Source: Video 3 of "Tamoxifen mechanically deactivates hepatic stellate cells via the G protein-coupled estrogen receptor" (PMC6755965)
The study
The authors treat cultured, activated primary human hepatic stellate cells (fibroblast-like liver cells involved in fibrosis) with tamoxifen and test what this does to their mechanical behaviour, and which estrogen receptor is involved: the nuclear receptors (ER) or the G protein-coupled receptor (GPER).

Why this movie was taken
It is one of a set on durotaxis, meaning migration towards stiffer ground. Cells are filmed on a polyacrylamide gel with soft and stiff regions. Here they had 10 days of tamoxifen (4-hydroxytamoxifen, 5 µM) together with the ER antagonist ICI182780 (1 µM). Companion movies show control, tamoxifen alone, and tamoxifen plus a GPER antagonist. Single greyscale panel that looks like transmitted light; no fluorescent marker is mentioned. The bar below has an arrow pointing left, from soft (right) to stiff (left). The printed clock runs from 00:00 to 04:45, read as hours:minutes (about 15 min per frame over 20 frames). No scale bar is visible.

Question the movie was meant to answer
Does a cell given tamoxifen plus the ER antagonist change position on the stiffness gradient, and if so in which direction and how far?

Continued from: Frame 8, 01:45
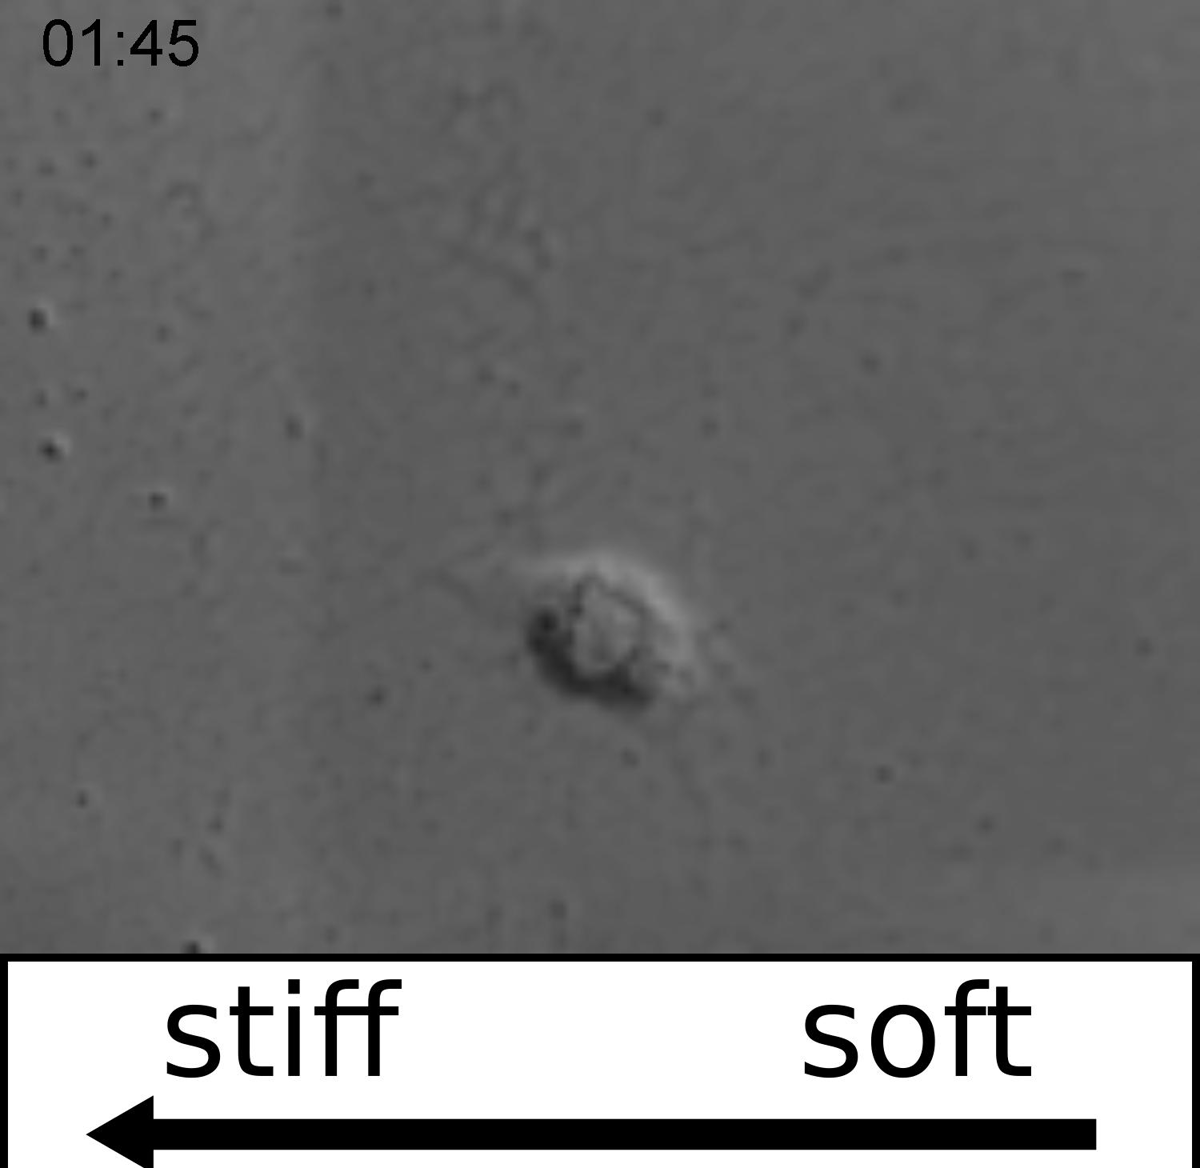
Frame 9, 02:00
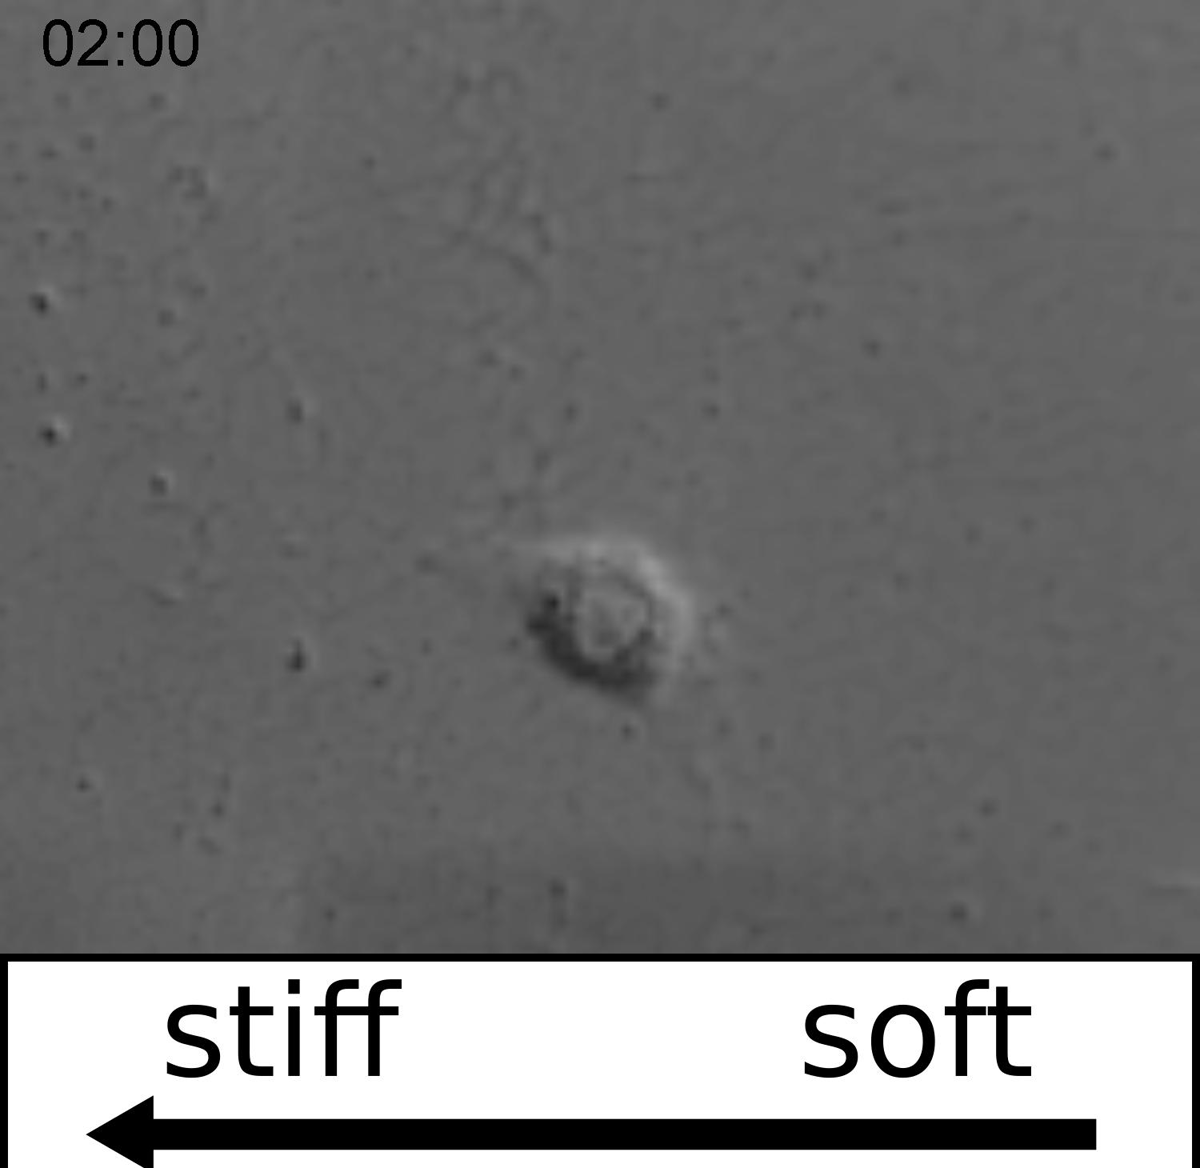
The stellate cell stays in place on the gradient while it continues to round up. The cell and the gel marks shift together between 01:45 and 02:00. Against the gel, its stiff-facing edge and its probable nucleus are essentially unchanged, so the small stiffward shift at 01:45 has not grown into migration.

The change is at the soft-facing end, where the low, tapered corner has been drawn in, leaving a steeper, smoother edge. The neighbouring margin bulges slightly outward, toward the soft side and across the gradient, by about a twentieth of the cell's length. The cell is probably letting go of weak peripheral adhesions while cortical tension redistributes its volume. That takes some contractility, but rounding up moves the cell nowhere without a gripping front, and no broad lamellipodium appears toward the stiff side.

The rounded clear area keeps its size and position within the body, so it is probably a real structure, most likely the nucleus, rather than a passing focus effect.

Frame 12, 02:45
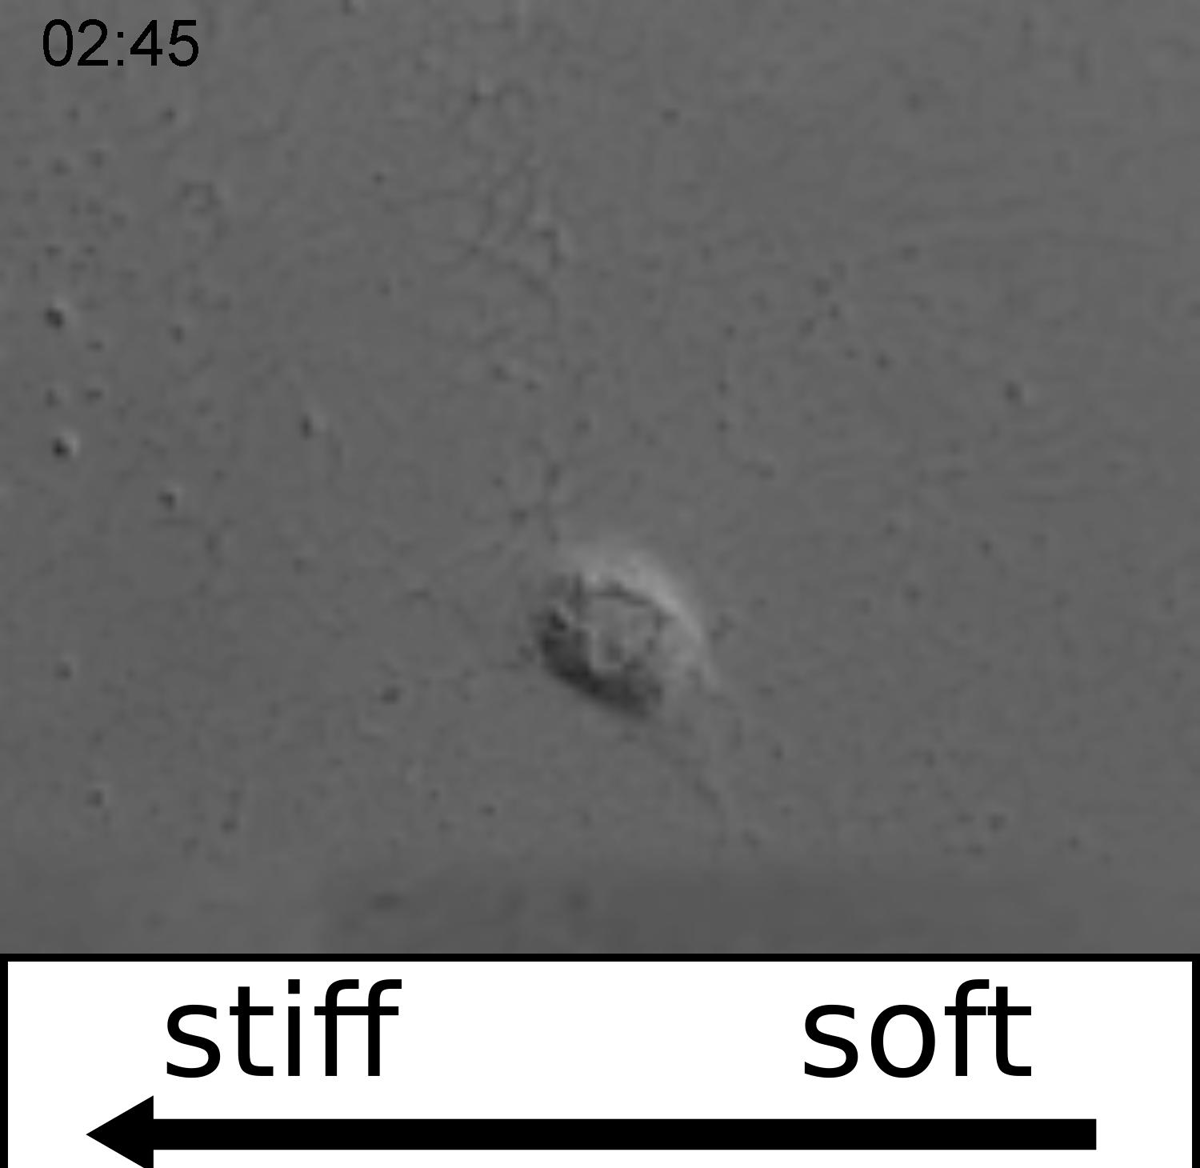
The stellate cell keeps drawing in its soft-facing margin, while its stiff-facing edge and probable nucleus stay almost still. Between 02:00 and 02:45 that margin retreats by about a tenth of the cell's length against the gel marks, giving up part of what the cell gained there in the first hour. The body also changes from round to slightly oval. Cortical tension is probably still collecting weakly attached margin, without a matching advance in front.

As the corner withdraws, a fine process becomes visible on the lower, soft-facing side, reaching roughly half a cell length or more. Its outer part is not new: a faint line lay at the same place on the gel from about 00:30. Only the stretch nearest the body is newly exposed. That fits a tail or retraction fibre left as the edge pulls in, with its far end still attached, better than an actin-driven protrusion growing out.

On the stiff-facing side, the faint moving line sweeps about another eighth of a cell length across the gel, obliquely toward the stiff side, between still marks. If it is the edge of a thin lamella, the cell is exploring stiffer ground without yet pulling its body there.

The clear area shows a small internal spot, possibly a nucleolus, which favours its being the nucleus.

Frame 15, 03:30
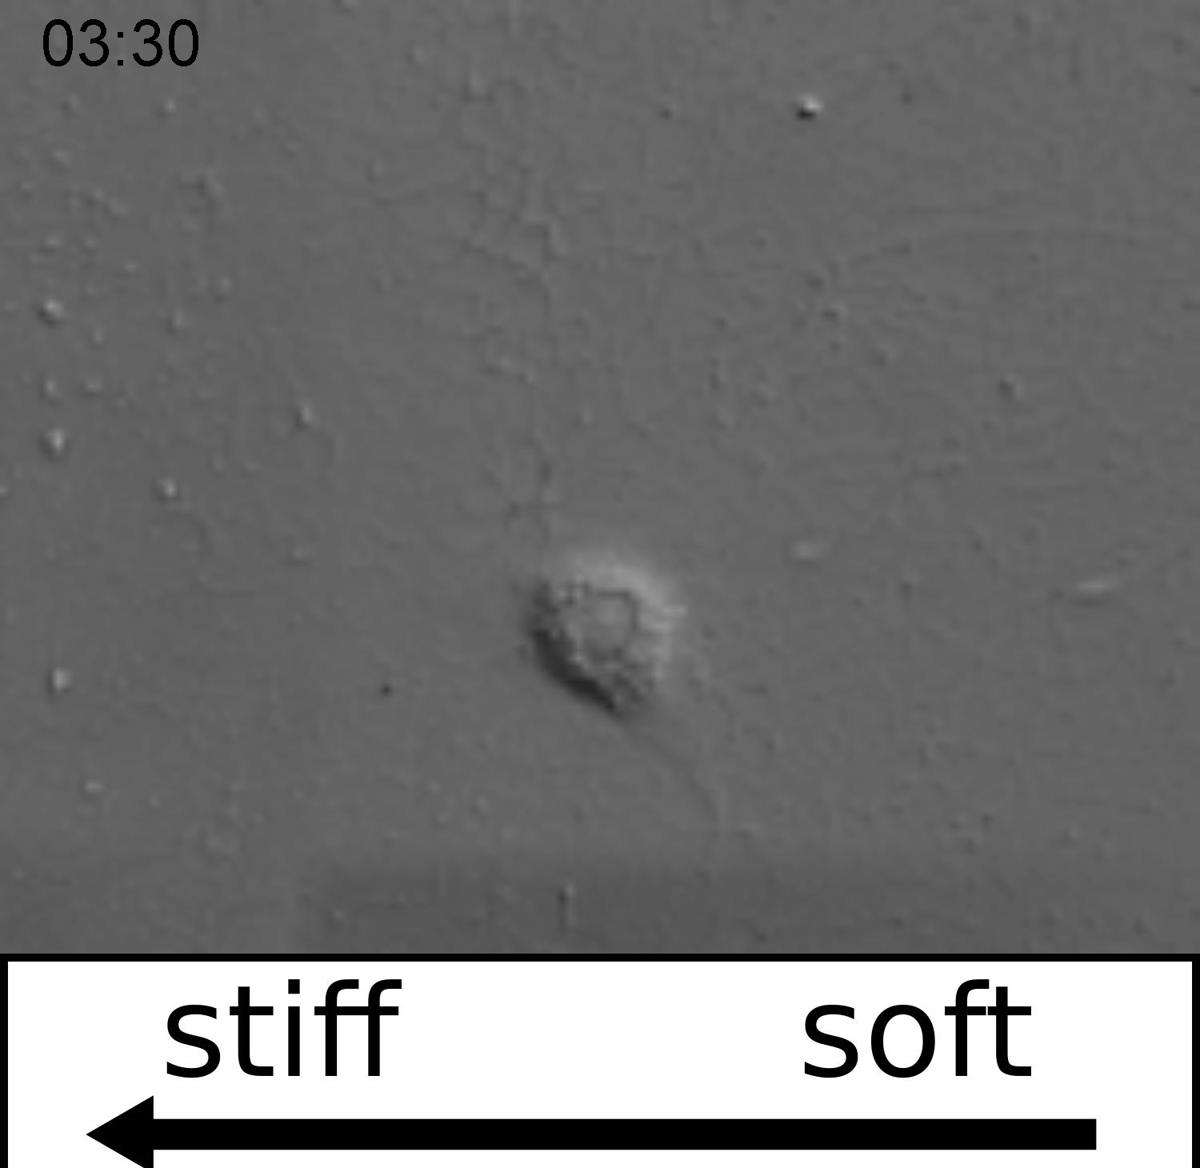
The stellate cell goes on drawing in its soft-facing side, and its probable nucleus now shifts toward the stiff side. Relative to the gel marks, the soft-facing margin retreats only slightly, by about a twentieth of the cell's length, leaving a rougher edge. The nucleus moves stiffward by a similar amount, mostly between 02:45 and 03:15, while the stiff-facing margin advances by little or nothing. The contents are therefore being pushed or pulled forward inside an almost stationary front. Probably cortical tension at the retracting side drives this, though a weak pull on the nucleus from the stiff side would look the same. No broad lamellipodium spreads ahead; the faint line on that side barely moves now.

The fine process persists as the adjacent margin draws in, with its far end nearly fixed on the gel and no clear growth. This supports a retraction fibre or anchored tail rather than a protrusion, so a few adhesions probably still hold, though traction is not measured.

The spot inside the clear area is no longer distinct, so the nucleolus reading is less secure.

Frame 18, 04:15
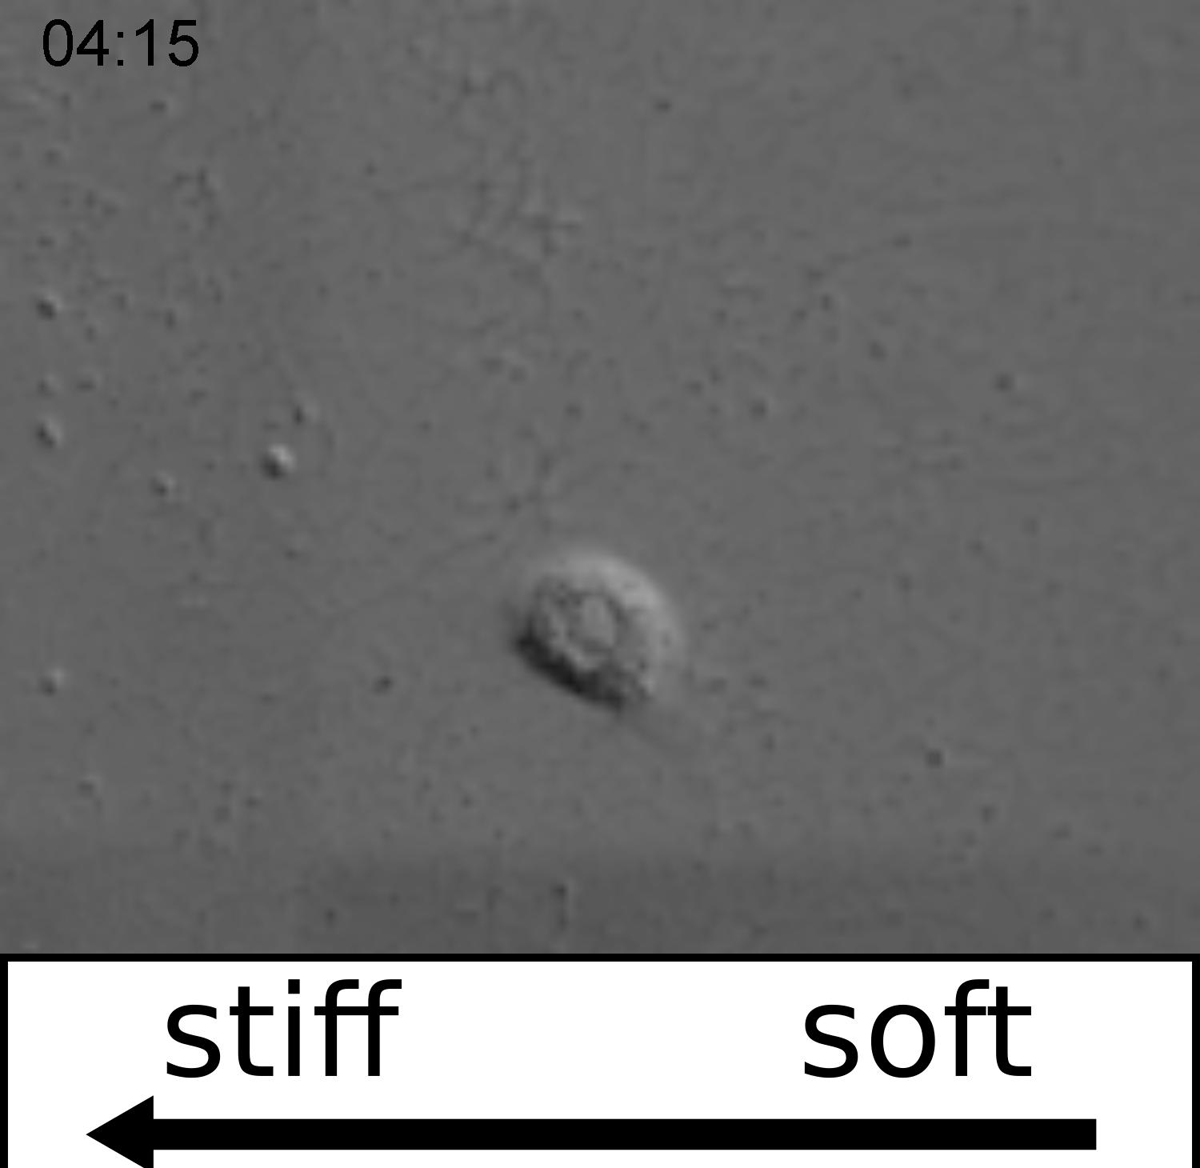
The stellate cell makes its clearest stiffward step so far, and it moves as a whole. Between 03:30 and 04:00 its stiff-facing margin edges forward by just under a tenth of a cell length relative to the gel marks, then nearly holds at 04:15. The soft-facing margin follows by a similar amount and changes from ragged to smooth and rounded, and the probable nucleus shifts the same way. Front, nucleus and rear moving together is slow translocation rather than compaction from behind, although the distance is small. Probably a weak, short-lived pull at the stiff side coincides with release at the soft side; cortical tension squeezing the body forward could also do it. No broad lamellipodium leads, and the faint moving line on the stiff-facing side is now hard to see.

The soft-side process is distinct at 03:45 but its outer part fades by 04:15. It may be detaching or thinning, as a retraction fibre would, although changed focus could hide its far end.

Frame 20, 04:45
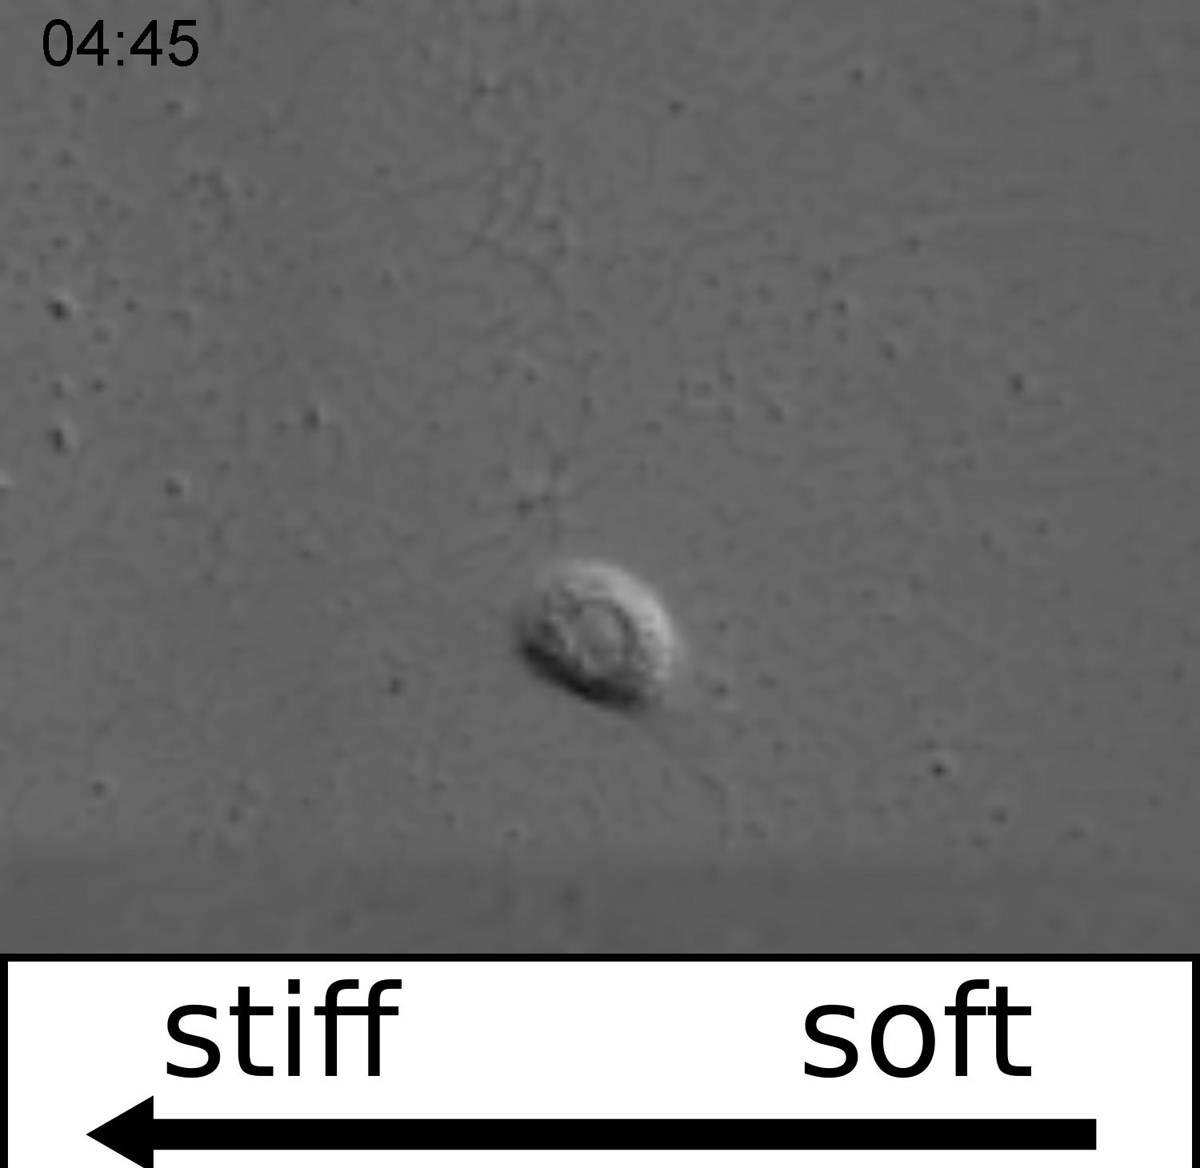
The stellate cell ends the movie creeping slightly stiffward while drawing in its soft side. Between 04:15 and 04:45 the gel marks drift toward the soft side. Against them, the soft-facing margin draws in by up to about a tenth of the cell's length, while the stiff-facing margin and probable nucleus shift stiffward by roughly half that or less. A sharper focus exaggerates some of the narrowing. No broad lamellipodium leads, so cortical tension is probably still tightening a weakly spread body, with at most a feeble pull in front. The cell is now a smooth oval, no longer as round as at 02:00.

The fine soft-side process is visible again at 04:30 and faintly at 04:45, so its apparent loss at 04:15 was probably a focus effect and the tail likely still holds.

Over 4 h 45 min the stiff-facing edge and the body's centre move stiffward by about one-sixth to one-fifth of a cell length. The cell is not shorter along the gradient than at 00:00, so this net shift is slow displacement; compaction mainly undid the early spreading on the soft side. So little travel fits tamoxifen suppressing durotaxis without needing ER, and GPER is a plausible route. One cell without force measurements cannot establish that; it needs the companion control and GPER-antagonist movies.

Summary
Durotaxis depends on actomyosin pulling against adhesions that hold better on stiffer gel. This single activated stellate cell, given tamoxifen plus the ER antagonist, shows only weak signs of such directed traction. It starts compact and thick at 00:00, with a tapered soft-side process. By 00:45 that process has shortened and the margin beside it has filled out, so the cell first spreads about a sixth of its length toward the soft side. It holds through 01:00. By 01:45 it has rounded up and shifted about a tenth of a length across the gradient. From 02:00 onward the soft-facing margin draws in. The probable nucleus follows stiffward from about 03:00, and front, nucleus and rear step stiffward together between 03:30 and 04:00. No broad lamellipodium leads, although a faint line on the stiff-facing side sweeps slowly over the gel. Weak adhesion with residual cortical tension probably explains most of this, though neither was measured.

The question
The cell changes position only slightly, toward stiffer gel. Comparing 00:00 with 04:45 and correcting for drift with fixed gel marks, its centre and stiff-facing edge move roughly one-sixth to one-fifth of a cell length, nearly all after 01:00. It also moves up to about a sixth of a length across the gradient, partly returning to a net tenth, so the stiffward shift need not be guided by stiffness. Its length along the gradient is not reduced overall, so the net shift is slow creeping; compaction mainly removes the early soft-side spreading. In the companion movies, also one followed cell each, the 10-day control cell travels stiffward by roughly a cell length. The tamoxifen cell stays near its start and ends slightly toward the soft side. The cell given the GPER antagonist spreads, sends out processes and moves stiffward by about two or more of its starting body widths. The ER-blocked cell therefore resembles tamoxifen alone, which fits an effect that needs GPER rather than ER. In pancreatic stellate cells, tamoxifen likewise still impairs mechanosensing with ICI182780 present (PMC6322386). One cell per condition, without force measurements, cannot prove the cause.

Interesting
1. A fine line at the stiff-facing side moves about a third of a cell length over the gel between 00:15 and 04:00 while nearby marks stay still. It could be the edge of a very thin lamella, a sweeping process, or a travelling gel wrinkle. If it is a lamella, the cell still probes stiffer ground and what fails is the pull. Confidence is high that it moves, low on identity. Membrane or actin labelling with traction imaging would separate these.

2. The outer part of the fine soft-side process stays at the same place on the gel from about 00:30, and its inner part appears as the corner withdraws (02:15 to 03:30). It is probably a retraction fibre or tail whose distal adhesion outlasts the cell edge, though a gel crease remains possible for the outer part. Confidence is high that it is fixed, moderate on identity. Paxillin labelling would test it.

3. Branching fine lines beside the cell, running mainly across the gradient, persist in place from 00:00 to 04:45. They could be matrix or membrane left by earlier migration, or simply gel cracks. Confidence in their persistence is high, in a cellular origin low. Fibronectin staining and cell-free gels would test this.

4. The cell never spreads broadly; it rounds up at 01:45 to 02:00 but is oval again by the end. Weak adhesion, low Rac-driven protrusion, soft local gel or drug stress could each limit migration, separately from reduced contractility. Confidence is high in the shape, low in the cause. Traction microscopy, stiffness mapping, viability dyes and ICI182780 alone would help, since ICI182780 can itself activate GPER (PMC3863501).

